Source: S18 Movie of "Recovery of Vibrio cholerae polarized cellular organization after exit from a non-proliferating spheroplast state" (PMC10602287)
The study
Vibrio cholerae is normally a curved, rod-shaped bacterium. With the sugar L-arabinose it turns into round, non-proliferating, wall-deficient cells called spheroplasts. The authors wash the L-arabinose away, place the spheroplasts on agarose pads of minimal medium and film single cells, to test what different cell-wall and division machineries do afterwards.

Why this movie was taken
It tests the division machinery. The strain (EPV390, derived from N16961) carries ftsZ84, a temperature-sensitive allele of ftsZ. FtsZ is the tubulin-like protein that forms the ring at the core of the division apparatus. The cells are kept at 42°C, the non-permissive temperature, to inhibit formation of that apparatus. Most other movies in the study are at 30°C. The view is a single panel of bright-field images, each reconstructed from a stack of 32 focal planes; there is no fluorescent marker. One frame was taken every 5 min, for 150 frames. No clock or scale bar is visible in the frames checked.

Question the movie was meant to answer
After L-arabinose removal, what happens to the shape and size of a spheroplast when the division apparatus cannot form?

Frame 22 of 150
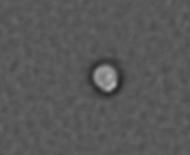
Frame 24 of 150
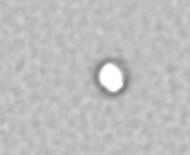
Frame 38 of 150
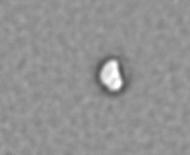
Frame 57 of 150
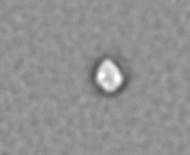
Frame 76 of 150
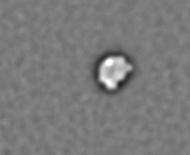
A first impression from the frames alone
Cytoplasm may draw back twice on the same side: a first reversible retraction, then engulfment. Seen: one flank flattens and notches at about frames 35-43 and refills by 52-57. A deeper pocket then opens on what looks like the same side at frame 64, encloses a dark cavity by frame 69 and is gone by 73. In the notes these are a flattening and a separate engulfment. Inference: they could be two attempts at one process at a remembered site, for example where the inner membrane is weakly attached to the wall or outer membrane. The first attempt would fail, and the second would succeed once envelope growth supplied more membrane. If so, engulfment has a threshold and a fixed location, and neither depends on a working FtsZ ring. Cell rotation between the two events is not excluded.

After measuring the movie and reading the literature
Cytoplasm pulls back, refills, then swallows periplasm
In one Vibrio cholerae spheroplast with its division protein disabled, the cytoplasm pulled back from one flank and filled it again, and later a deep pocket opened elsewhere on the same side and was engulfed; the source paper already says a minority of cells need several engulfment attempts.

What could not be tested comes first: S18 is a single unmarked cell, the only ftsZ84 movie at 42 C, so neither the contents of the emptied flank nor repetition in this strain can be checked. The one test of a fixed site came out against it.

A spheroplast made by L-arabinose carries excess periplasm as a crescent on one side. During recovery the cytoplasm usually wraps around this excess and expels it. The reader proposed that this cell tried twice at one remembered site.

Both episodes are real in this cell. Between frames 26 and 43 the cytoplasm edge on the right flank drew back from 10.9 to 6.6 pixels, while the opposite side stayed near 10.4-10.6 and the outer halo boundary on the retracting side stayed near 22. By frame 54 the edge was back at 11.2. One-sided withdrawal behind a stationary outer boundary is what local periplasmic widening would look like. The sharp notch, however, clears noise only at frames 43-44. The second pocket starts at frame 61-62, is 12 pixels deep by frame 66, closed at 67-68 and gone by 71-73.

The shared site holds for the broad side only. The deepest notch lay near 0 degrees and the second pocket opened near +50; the sector that had retracted most was by then bulging outward. Rotation stays unresolved. Marked movies suggest why a side would be conserved: in 3 of 3 (S1-S3) a single crescent lies where the pocket forms. In S1 the crescent slides by about 25 degrees before opening, and in S3 it persists behind a convex outline for 48 frames. So refilling need not mean cleared periplasm, and passive reshaping is a serious rival to an aborted attempt.

No clear retract-refill-engulf sequence appeared in the 5 other movies opened. S6 is nearest, with a shallow end concavity that comes and goes; S1-S3 show no rebound and S4 deepens progressively.

The paper already reports crescent origin, failed or repeated attempts in 6% of events, and engulfment by ftsZ84 cells at 42 C. Fig 2E jumps from 0 to 300 min, omitting the first episode. What is added is one measured example of a reported behaviour.

A growth requirement is conceivable: hull area was 0.97 and 1.10 of its start in 2 non-completing events and 1.22-1.44 in 4 completing ones. This is post hoc, from five selected cells, and confounded with time; S6 had to be excluded. Periplasmic and surface markers in many ftsZ84 and wild-type recoveries would test it.

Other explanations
1. Passive reshaping, sliding or tilting of a persistent crescent with no first attempt: about 0.33. For: S1 crescent slides, S3 crescent is hidden behind a convex outline; S18's first concavity is shallow and wanders from +50 to -9 deg. Against: sharp local notch at f43-44 and static opposite side.
2. Cell roll bringing different envelope to the same image side: about 0.09. For: left outline fits better with 12-18 deg turning. Against: contour features change gradually, no jump. Out-of-plane roll is untested.
3. Focus, reconstruction or display artefact: about 0.03. For: intensity step at f23-24, saturation, unsteady halo in the 15-60 deg sector. Against: one-sided, more than 10 frames long, begins after the step.
Unrelated molecular causes for the two events cannot be separated from rival 1 without markers.

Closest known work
PMC10602287 (opened; the source and the only paper opened). Same: one-sided periplasmic crescent, failed and repeated engulfment attempts, engulfment in ftsZ84 at 42 C. Left as new: one ftsZ84 cell with a measured reversible retraction about 95 min before the pocket, and the roughly 50 deg offset between them.
Not opened, search results only: PMC4401780 (V. cholerae wall-deficient spheres); PMC12880740 (meropenem spheroplasts recover to rods); PMC7991099 (E. coli L-form reversion); PMC8092314 and PMC7002073 (aPBP roles). The parts shown do not mention repeated retraction. The source's ref 49 on antibiotic-induced V. cholerae spheres was not found or read.

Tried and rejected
Pixel-mask solidity and depth: too coarse, replaced by subpixel contours. Halo-thickness kymograph: striped by halo leakage, qualitative only. Outline correlation for rotation: 0-36 deg depending on pair, unreliable. Fixed-point memory: came out against. S6 as a size-gate datum: dropped because the measured concavity was the waist. Focus artefact: disfavoured by the static opposite side. Seven literature searches found no description of a retract-refill-engulf sequence; absence from this search is weak evidence.

